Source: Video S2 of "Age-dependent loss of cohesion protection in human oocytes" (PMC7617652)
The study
The authors use high-resolution microscopy of human oocytes, with live imaging of human and bovine oocytes, to study shugoshin 2 (SGO2), a protein known from mouse work to protect the cohesin that links sister chromatids during meiosis.

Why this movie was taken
To follow SGO2 in a living oocyte, alongside antibody staining of fixed oocytes. mRNA encoding human SGO2 fused to eGFP was injected (green). The supplied caption gives no species; from the file order and the red colour this is probably a bovine oocyte from abattoir ovaries, co-injected with H2B-mCherry mRNA to mark chromosomes (red). A human oocyte with chromosomes labelled by the dye sir-DNA cannot be ruled out. No inhibitor treatment is mentioned for these live movies. Single merged panel, maximum projection of optical sections 2-2.5 µm apart through the whole oocyte; Airyscan confocal. The printed clock runs from 0 to about 14 h 12 min over 35 frames, about 25 min apart (methods state 20 min). Scale bar 30 µm.

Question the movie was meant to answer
Where is tagged SGO2 in the living oocyte relative to the chromosomes, and does its distribution change over time?

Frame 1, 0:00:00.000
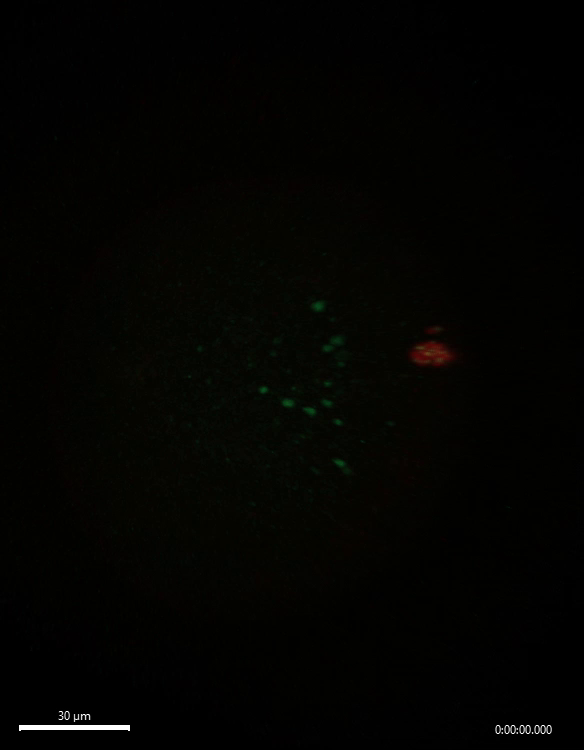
The system is a mammalian oocyte, probably bovine, carrying its chromosomes through meiosis. Cohesin rings hold sister chromatids together, and separase opens them in two steps: along the arms at anaphase I, then at the centromeres at anaphase II. In mouse, SGO2 recruits the phosphatase PP2A, which keeps centromeric cohesin dephosphorylated and so resistant to separase in the first division. The movie asks where human SGO2-eGFP sits relative to chromosomes marked by H2B-mCherry (or possibly sir-DNA), and whether it stays there.

The chromosomes are already condensed and gathered into a compact mass about 12 µm across, off-centre and apparently near the cortex. This fits a late prometaphase or metaphase plate, probably of meiosis I, although the spindle is unlabelled and the stage is unproven. A smaller chromatin body lies just beside the mass, perhaps an unaligned chromosome.

SGO2 forms small discrete foci within the chromosome mass rather than coating it evenly, as expected for protein concentrated at centromeres or kinetochores, though projection cannot resolve individual sites. Larger SGO2-eGFP-channel bodies, a few micrometres wide, are scattered through the cytoplasm without chromatin signal. They may be clusters of excess tagged protein or autofluorescent granules; their behaviour over time may help distinguish these.

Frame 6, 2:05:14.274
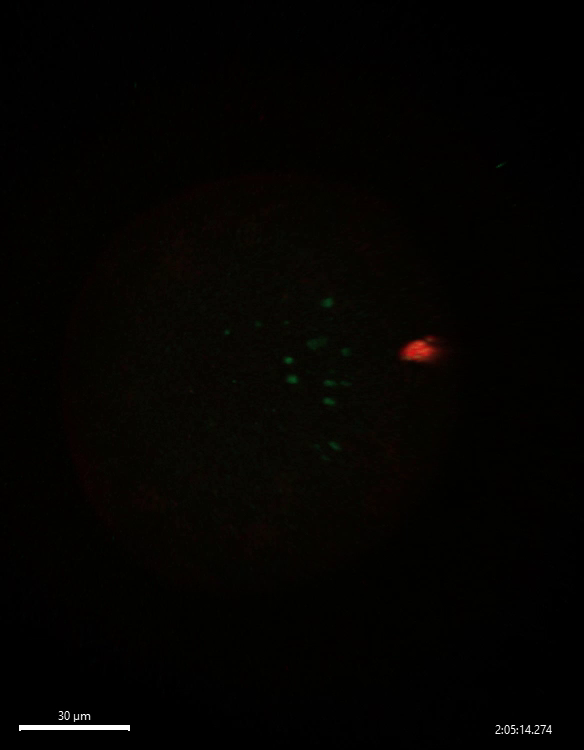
The oocyte has not separated its chromosomes in these two hours: they stay in one compact mass near the cortex, consistent with an oocyte held in prometaphase or metaphase. The small outlying chromatin body stays apart for the first 75 minutes or so, then closes in and now almost touches the main mass. It may be a late chromosome being pulled into alignment, but rotation of the spindle would look similar in projection, and the mass also changes its tilt.

SGO2 remains in foci among the chromosomes. They stand out less now mainly because the chromatin signal has brightened, so this is not evidence that SGO2 is leaving. That brightening, with a faint rise in the cytoplasm and at the cell edge, would fit ongoing H2B-mCherry translation, though dye uptake could do the same.

The cytoplasmic SGO2-channel bodies drift by several micrometres without joining the chromosomes, so their identity remains open.

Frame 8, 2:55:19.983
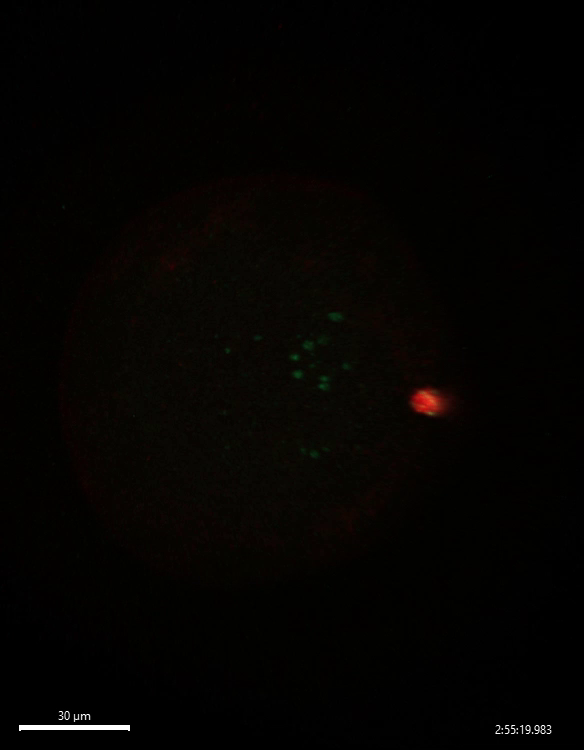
The oocyte still has not divided its chromosomes, but the whole set has moved as one unit. The chromosome mass shifts about 14 µm along the cell edge, mostly in the second 25 minutes, while the oocyte outline stays put. Several cytoplasmic SGO2-channel bodies shift in the same rotational sense but by less, and those nearer the cell centre barely move or go the other way. The oocyte therefore did not simply turn as a rigid whole in the image plane. The spindle may have been carried by cortical actin or cytoplasmic flow, but some rolling of the oocyte could contribute.

The mass also goes from elongated to rounder, probably because the plate now faces the viewer more squarely. The small outlying chromatin body is no longer distinct, so it has either joined the plate or is hidden by this turn.

SGO2 still marks discrete points on the chromosomes, now clearest around the edge of the mass, with no sign of loss. The cytoplasmic bodies remain separate from it.

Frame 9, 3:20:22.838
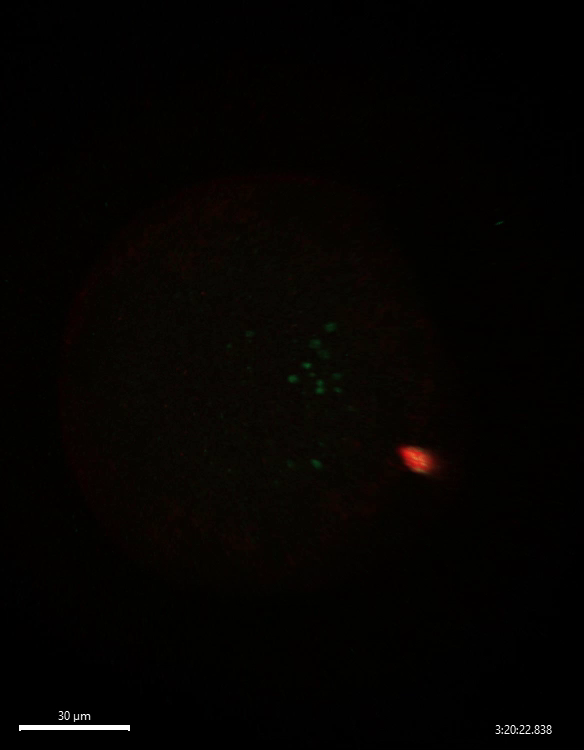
The oocyte has still not segregated its chromosomes, and the whole set keeps travelling along the cell periphery, another 15-16 µm in the same direction. That averages about 0.6 µm per minute, so the earlier shift was part of a sustained movement. Most cytoplasmic SGO2-channel bodies move only about 1-3 µm, far less than turning in the image plane as a rigid cell would require. The spindle may therefore be sliding beneath the cortex, perhaps carried by actin-driven flow, although rolling of the oocyte could still contribute.

The chromosome mass is elongated again, about 11 µm long and pointing roughly toward the cell edge. It has probably tilted back toward an edge-on view; one stretched mass without a gap is not evidence of anaphase.

SGO2 stays with the chromosomes throughout, now visible as short streaks within the mass as well as along its edge. Tilt, or motion during the optical stack, may explain this change better than redistribution. The cytoplasmic bodies neither follow nor join the chromosomes, so they behave as a separate pool.

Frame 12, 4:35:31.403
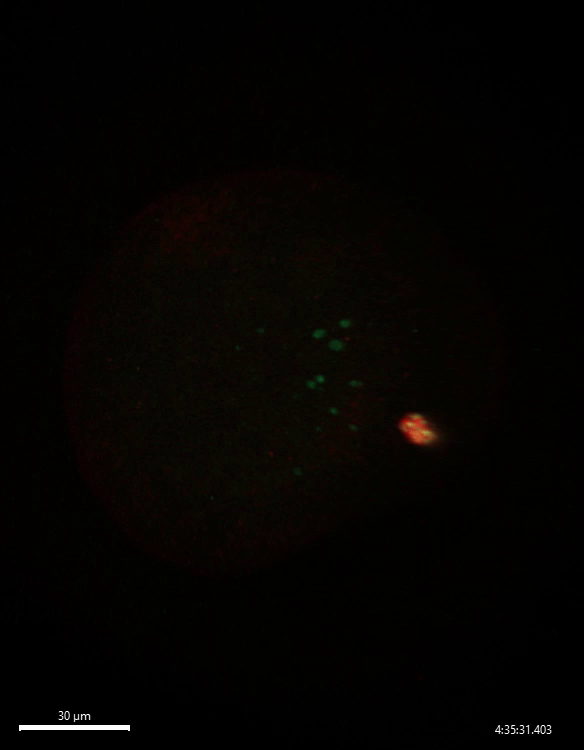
The oocyte still holds all its chromosomes in one compact mass, so anaphase has not started. The mass's sustained travel has ended: it moves about 5 µm further, then returns some 13 µm over the last 50 minutes, which argues against steady one-way spindle migration.

The oocyte's outline also changes, bulging on the chromosome side by very roughly 15-20 µm and flattening next to the bulge. Cell deformation or rolling may therefore explain part of the movement I attributed to sliding beneath the cortex. The bulge might reflect cortical actomyosin activity near the chromosomes, but without segregation it cannot be called polar body extrusion.

SGO2 now resolves into several bright foci across the mass, where streaks were seen before, as expected for many centromeres or kinetochores. Its signal has risen relative to chromatin while the cytoplasmic bodies show no matching brightening. More SGO2-eGFP may be loading, though a change in tilt or depth could sharpen the foci. There is no sign of SGO2 loss.

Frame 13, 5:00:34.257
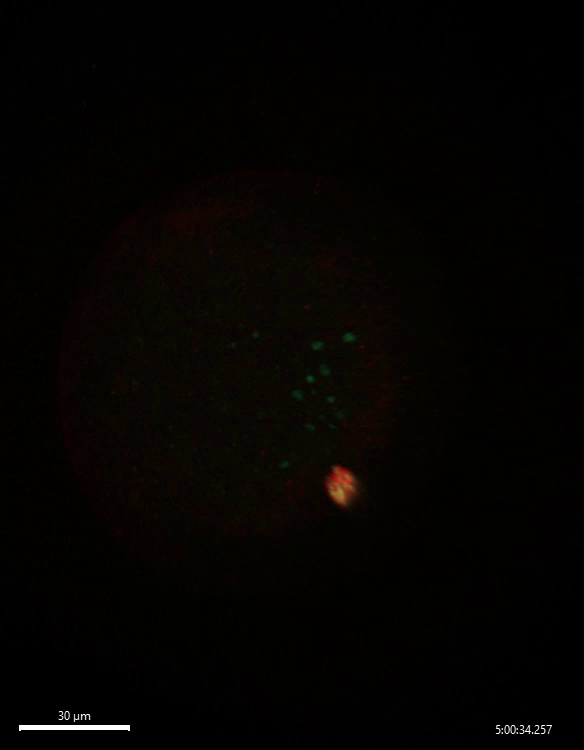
The oocyte still has not entered anaphase, but its whole chromosome set makes its largest move so far, about 25 µm along the periphery in 25 minutes (roughly 1 µm per minute). The cell changes shape too: the bulge on the chromosome side has gone from its former place, and the faint edge there now lies well inside its earlier position, while the opposite side hardly moves. Cytoplasmic SGO2-channel bodies shift in the same rotational sense, by only about 3-8 µm. This favours regional deformation or flow, probably driven by cortical actomyosin, with some rolling, over independent spindle sliding. The loss of the bulge without chromatin left behind confirms that it was not a polar body.

SGO2 stays on the compact mass, about 11 by 9 µm, but now appears as oblique streaks, stronger in the outer half. The mass has probably tilted; its single outline gives no evidence of segregation or SGO2 loss. The further rise in SGO2 suggested earlier is not clearly continued here.

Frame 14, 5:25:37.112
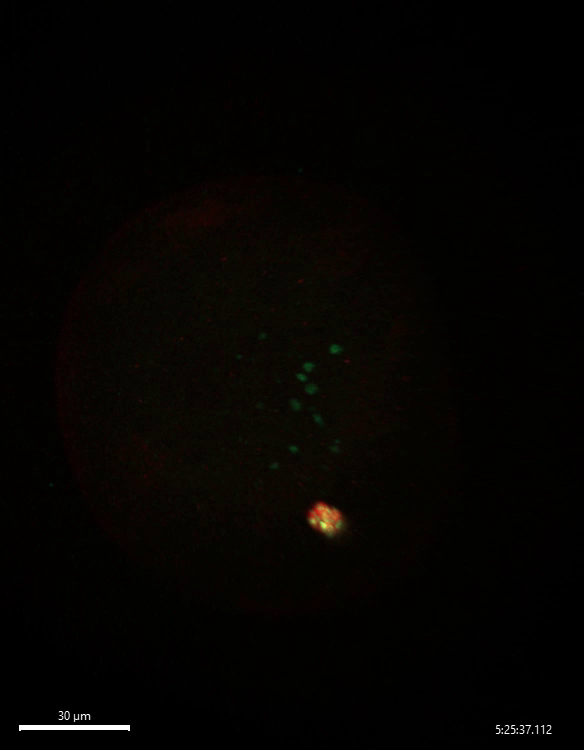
The oocyte still holds its chromosomes in one compact set, about 10 by 9 µm, with no sign of anaphase. The set moves another 10 µm or so, slower than in the previous interval. The cell bulges again, now on the side the chromosomes have reached: the edge there swells outward by about 13-18 µm, leaving the chromosomes well inside it in projection, while the flank that bulged at 4:35 stays drawn in. The bulge has therefore shifted around the periphery in the same direction as the chromosomes. Most cytoplasmic SGO2-channel bodies move 3-9 µm in a similar direction, while those farthest away move least. Regional contraction pushing cytoplasm from one flank to another would do this; in starfish oocytes a band of myosin-driven cortical contraction travels round the cell (PMC5636809). Nothing here labels actomyosin, and rolling could contribute.

SGO2 is again resolved as many separate foci, where streaks dominated 25 minutes ago, which fits SGO2 at many centromeres or kinetochores. Its signal on the chromosomes also rises by about half, while chromatin rises only about a tenth and the cytoplasmic bodies much less. More SGO2-eGFP is probably loading, as mouse centromeres gain SGO2 through prometaphase I (PMC12436617), though a shallower position could add. One focus at the edge shows little chromatin signal, perhaps a protruding kinetochore, but overlap in depth makes this uncertain.

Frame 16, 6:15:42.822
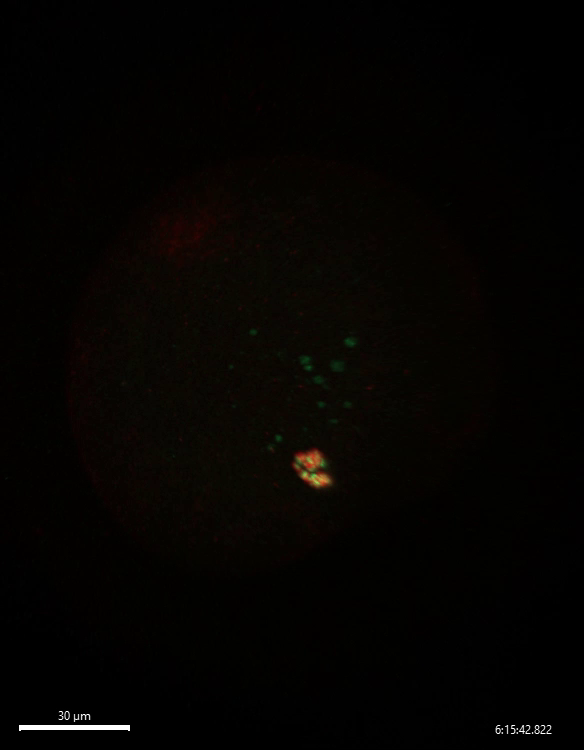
The oocyte's chromosome set no longer looks like one unbroken mass: a narrow cleft, about 1-2 µm wide, now divides it into a larger inner group and a smaller group nearer the cell edge. This could be the very start of anaphase I. Yet the whole set is still only about 11-13 µm across, the groups are unequal, and a plate with a gap between bivalents, turned toward the viewer, would look similar. Steady widening would support segregation.

SGO2 remains as foci in both groups, several lying along the cleft. In anaphase, centromeres normally lead toward the poles, so centromeric SGO2 facing the cleft argues somewhat against separation, although projection can mislead. Its signal shows no clear loss.

The set also moves about 14 µm inward, mostly in the second 25 minutes. The bulge on that side collapses, its edge drawing in by about 14-18 µm, while another flank swells outward by about 9-14 µm; cytoplasmic bodies move about 2-5 µm. The bulge has moved on around the periphery, as repeated regional contraction would drive it, and the chromosomes are carried inward as their flank contracts. Rolling remains possible.

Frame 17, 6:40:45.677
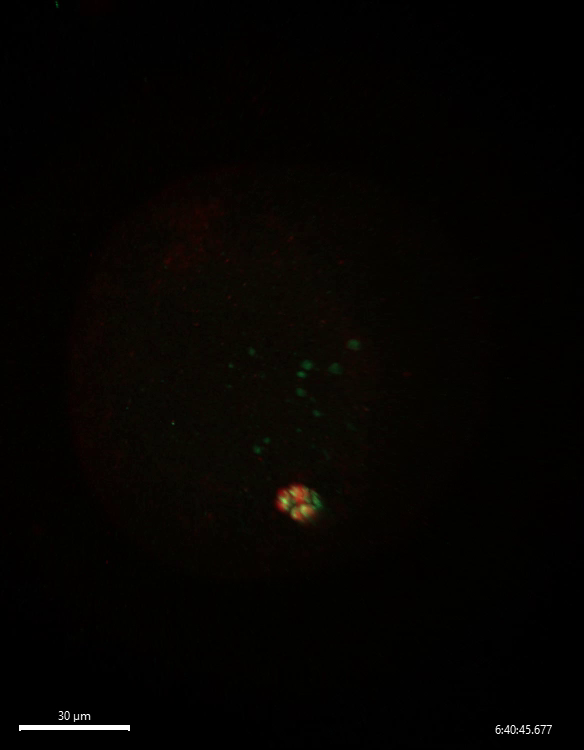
The oocyte has not begun anaphase. The two chromosome groups did not move apart; instead the set is now one rounded cluster, about 12 by 11 µm, split into several lobes by narrow gaps in different directions. Individual bivalents are probably showing in a plate turned more squarely toward the viewer, so the cleft I raised as a possible start of anaphase I was more likely a gap between bivalents.

SGO2 remains in many foci and short streaks across these lobes, as expected for centromeric or kinetochore regions, with no clear loss. At one edge SGO2 lies beyond most of the chromatin signal, while the opposite edge is chromatin-rich. Movement between channel recordings could cause this offset, so it is not good evidence that SGO2 is leaving.

The set moves about 10 µm back toward the periphery, another reversal, while cytoplasmic bodies shift unevenly, from about 1 to 6 µm. This again fits local flow or deformation, possibly with rolling.

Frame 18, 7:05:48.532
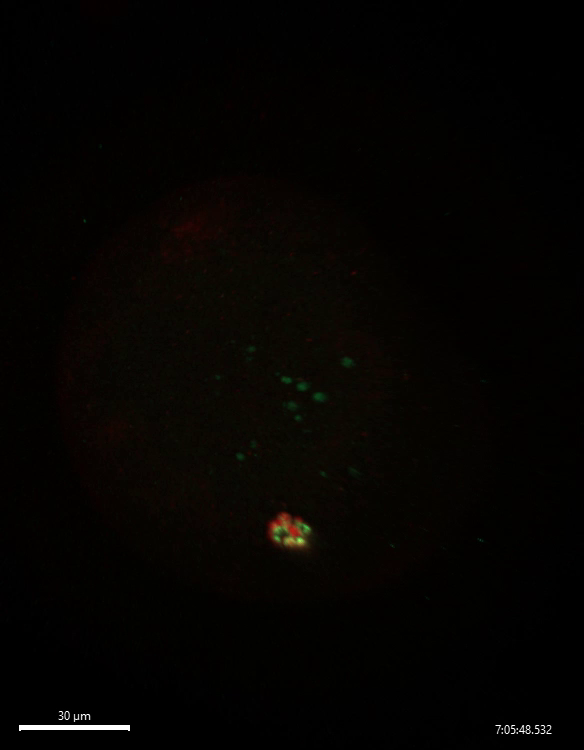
The oocyte is still before anaphase I, and its chromosomes now lie in a partial ring around one central chromatin-rich lobe. The set remains about 12 by 10 µm, with small chromatin-poor gaps but no two separating groups. Bivalents are probably spread across a plate seen nearly face-on, which further weakens the earlier idea that a cleft marked the start of anaphase.

SGO2 resolves into sharper foci, many arranged around the ring, while the central lobe and the chromatin on the cell-interior side carry little. Much of that chromatin may be chromosome arms, fitting concentration near centromeres or kinetochores. Tilt, depth or movement between channel recordings could also cause this unevenness, so it does not show SGO2 leaving.

The set moves about 8 µm toward the periphery as the cell changes shape again. The edge on the chromosome side swells outward by about 6-10 µm, while a flank roughly a third of the way around draws in by about 10-15 µm, and most trackable cytoplasmic bodies move, by up to about 7 µm. Contraction of one flank, pushing cytoplasm and chromosomes toward another, fits better than displacement of the whole oocyte; rolling may add to it.

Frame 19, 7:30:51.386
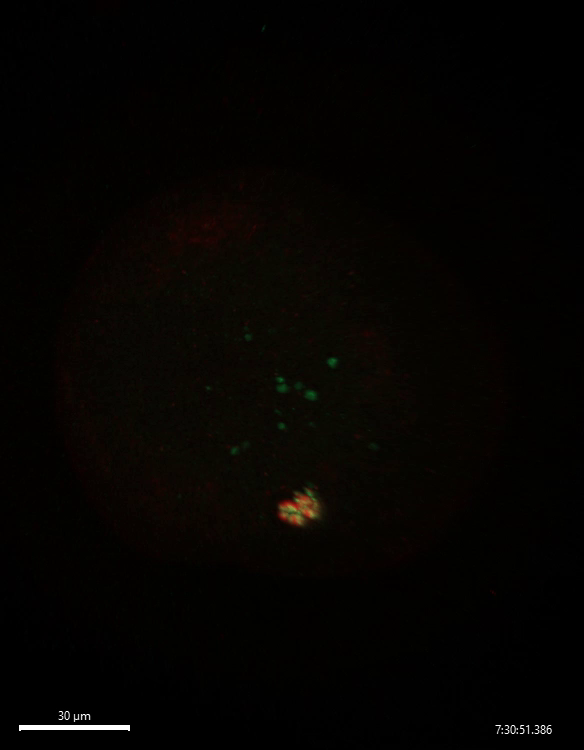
The oocyte still shows no anaphase. Its ring of chromosomes has become two abutting, lobed groups in a set about 12 by 9 µm, with only a narrow notch between them. An earlier cleft came and went without segregation, so this one more probably reflects the plate tilting away from face-on; only sustained widening would indicate homologues separating.

SGO2 stays on both groups as foci and roughly parallel streaks lying across the set's long axis, with no clear loss. Bivalents stretched along the spindle axis in a partly edge-on plate could produce this pattern, but so could motion during the optical stack. A few SGO2 spots extend past the chromatin at the inner end of the set, possibly protruding kinetochores or a channel offset.

The chromosomes move about 7 µm inward, and the nearest cell edge retreats by a similar amount, while the flank that drew in 25 minutes ago swells out again by about 5-15 µm. The chromosomes again move inward as their own flank contracts, which favours cortical deformation carrying them, with rolling possible; most trackable cytoplasmic bodies shift only 2-4 µm, not all in the same direction.

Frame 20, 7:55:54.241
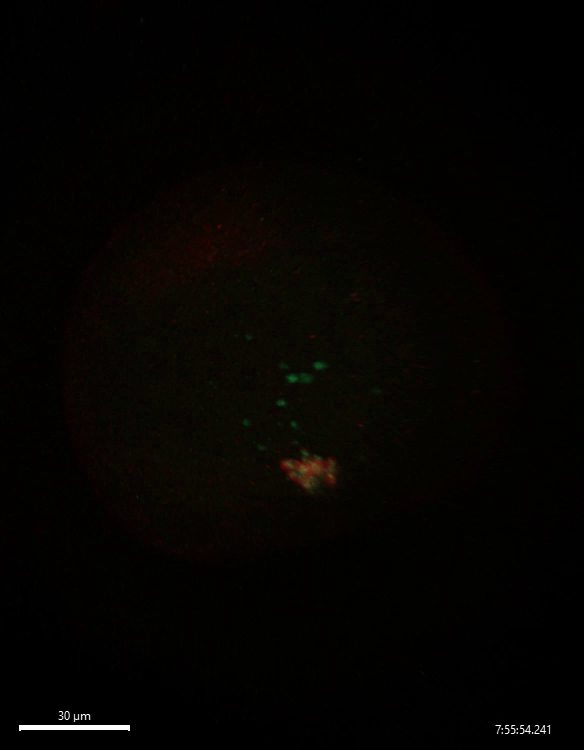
The oocyte still has not entered anaphase. The notch between the two chromosome groups has not widened into a gap; the chromosomes form one irregular, lobed patch, about 15 by 10 µm, broader than before. The plate has probably turned to a flatter view, or its bivalents have loosened. Motion during the optical stack could also stretch the patch, so its size alone does not show segregation.

SGO2 remains on the chromosomes, but its streaks have become softer, dimmer foci. The chromatin signal dims and blurs too, which favours depth or motion over SGO2 loss. A few SGO2 spots still project from the cell-interior side, perhaps kinetochores or a channel offset.

The set moves another 9-10 µm inward, while the faint cell edge behind it appears to draw in by a similar amount. Several cytoplasmic bodies on that side appear to shift inward by about 5-8 µm, whereas one farther away barely moves. This again fits regional cortical contraction displacing the nearby cytoplasm and spindle, with rolling still possible.

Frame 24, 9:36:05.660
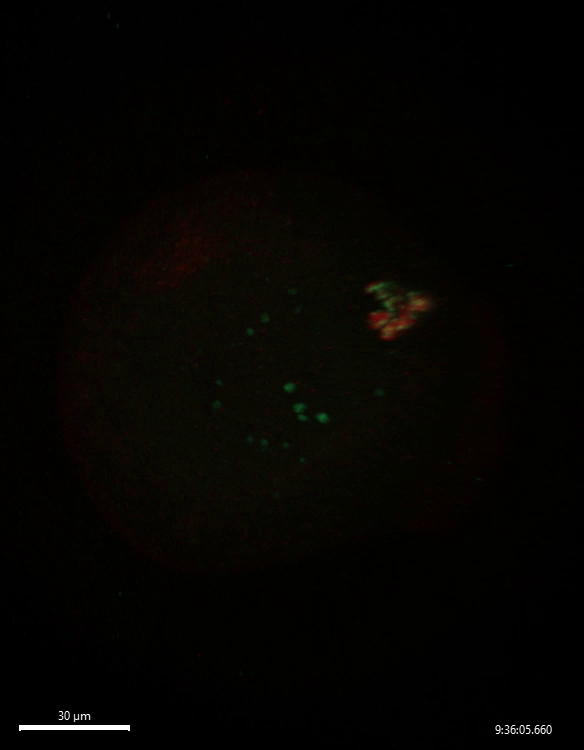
The oocyte has no clear anaphase, but its chromosome set travels farther than ever. After a back-and-forth hour it moves about 22 µm and then 24 µm in successive 25-minute steps, roughly 0.9 µm per minute, crossing the projected interior to another peripheral region. Over these two steps the diffuse patch and cell edge on the far side stay nearly fixed, but the bulge shifts with the chromosomes: the edge behind them draws in by about 8-10 µm and the edge ahead swells by about 6-8 µm. Central SGO2-channel bodies shift only 1-6 µm per step. The chromosomes thus travel several times farther than the cortex or central cytoplasm, which favours spindle transport or local flow, probably actin-driven, acting alongside the deformation; rolling would still move central bodies least.

The set has loosened from about 15 by 10 µm to 18 by 16 µm, with an open gap between a thin group and a bulkier one that meet at one side. Bivalents may be less tightly aligned, or the plate flatter to the viewer; early separation is unproven.

SGO2 persists as foci and streaks, strongest over the chromatin-poor gap and thin group. Protruding centromeres could explain this, but movement between channel recordings could too.

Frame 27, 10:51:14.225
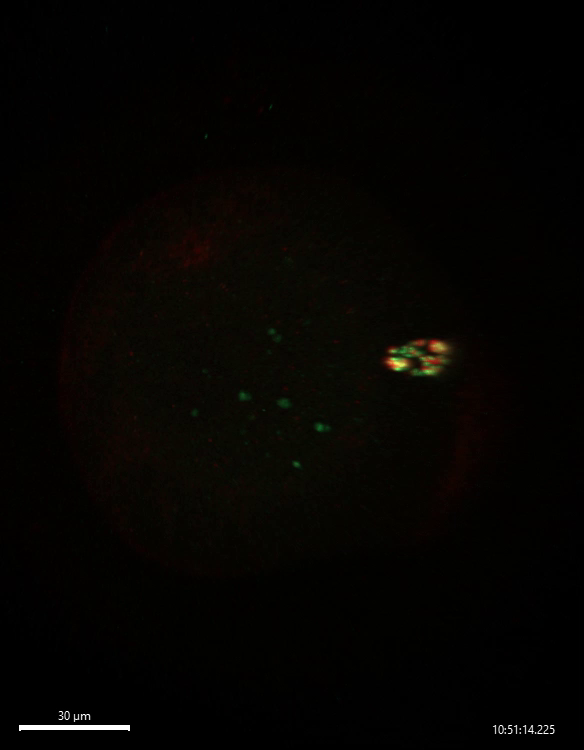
The oocyte still shows no anaphase: the loosened chromosomes gather again instead of parting. The set first spreads to about 21 by 16 µm, with a small SGO2-rich group nearly separate, then condenses to 16 by 12 µm and now forms an oval of about 18 by 10 µm around a chromatin-poor centre. The earlier gap was therefore probably not early homologue separation; tilt or renewed bivalent alignment fits better.

SGO2 now shows as many crisp foci around the whole oval, about twenty in projection and several directly over bright chromatin at its two ends. Its signal on the chromosomes roughly doubles over these 75 minutes, against a rise of about 40% for chromatin and little change in the cytoplasmic bodies. A shallower position may sharpen both, but SGO2 has gained on chromatin beyond any earlier time, which suggests further loading of the tagged protein.

The chromosomes reverse their travel, moving 6, 6-7 and then 10-11 µm per step, mostly along the periphery, while the cell's broad bulge holds its place. The chromatin channel nearly doubles in a crescent along the bulge's outer edge, without a matching SGO2 rise. It contains no condensed chromosomes, so it is not a polar body; free tagged histone, dye or organelles could give it. Central cytoplasmic bodies drift up to about 7 µm per step in differing directions, spreading apart. Rigid rolling alone cannot explain this; local flow probably contributes.

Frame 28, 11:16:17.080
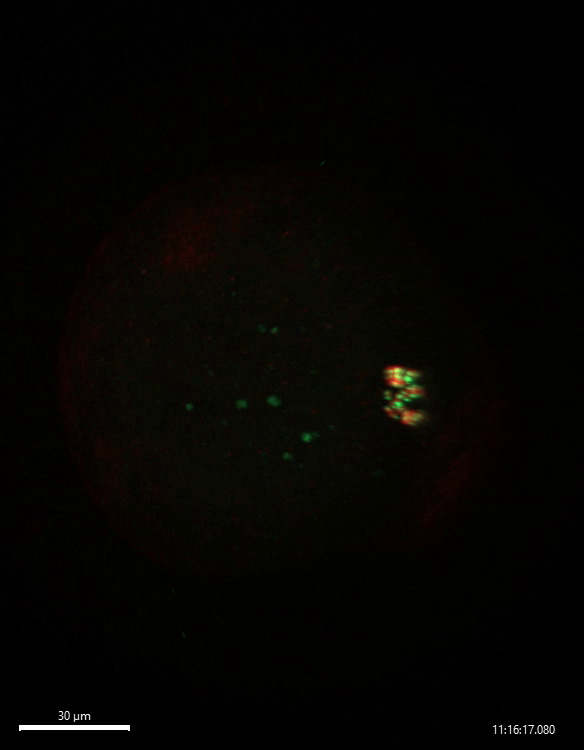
The oocyte still has not entered anaphase; its chromosome set has reoriented instead. The set keeps its length of about 17 µm, but its long axis, which pointed toward the cell edge, now lies roughly along it. A plate turning with its spindle, or tilting in depth, would do this. Chromatin-rich groups sit at both ends, but smaller lobes still bridge them, so homologues are not clearly segregating.

SGO2 remains as many foci in all groups, with some of the brightest in the middle where chromatin is sparse. These may be centromeres or kinetochores seen between chromosome arms, or a channel offset. The fine streaks kept their direction while the set turned, so they probably reflect motion during the optical stack more than the stretched bivalents I suggested at 7:30.

The chromosomes travel another 11 µm, mainly along the periphery, while most trackable cytoplasmic bodies shift only 2-5 µm, with a shared drift toward the opposite side. This again fits spindle movement plus local flow, with rolling possible.

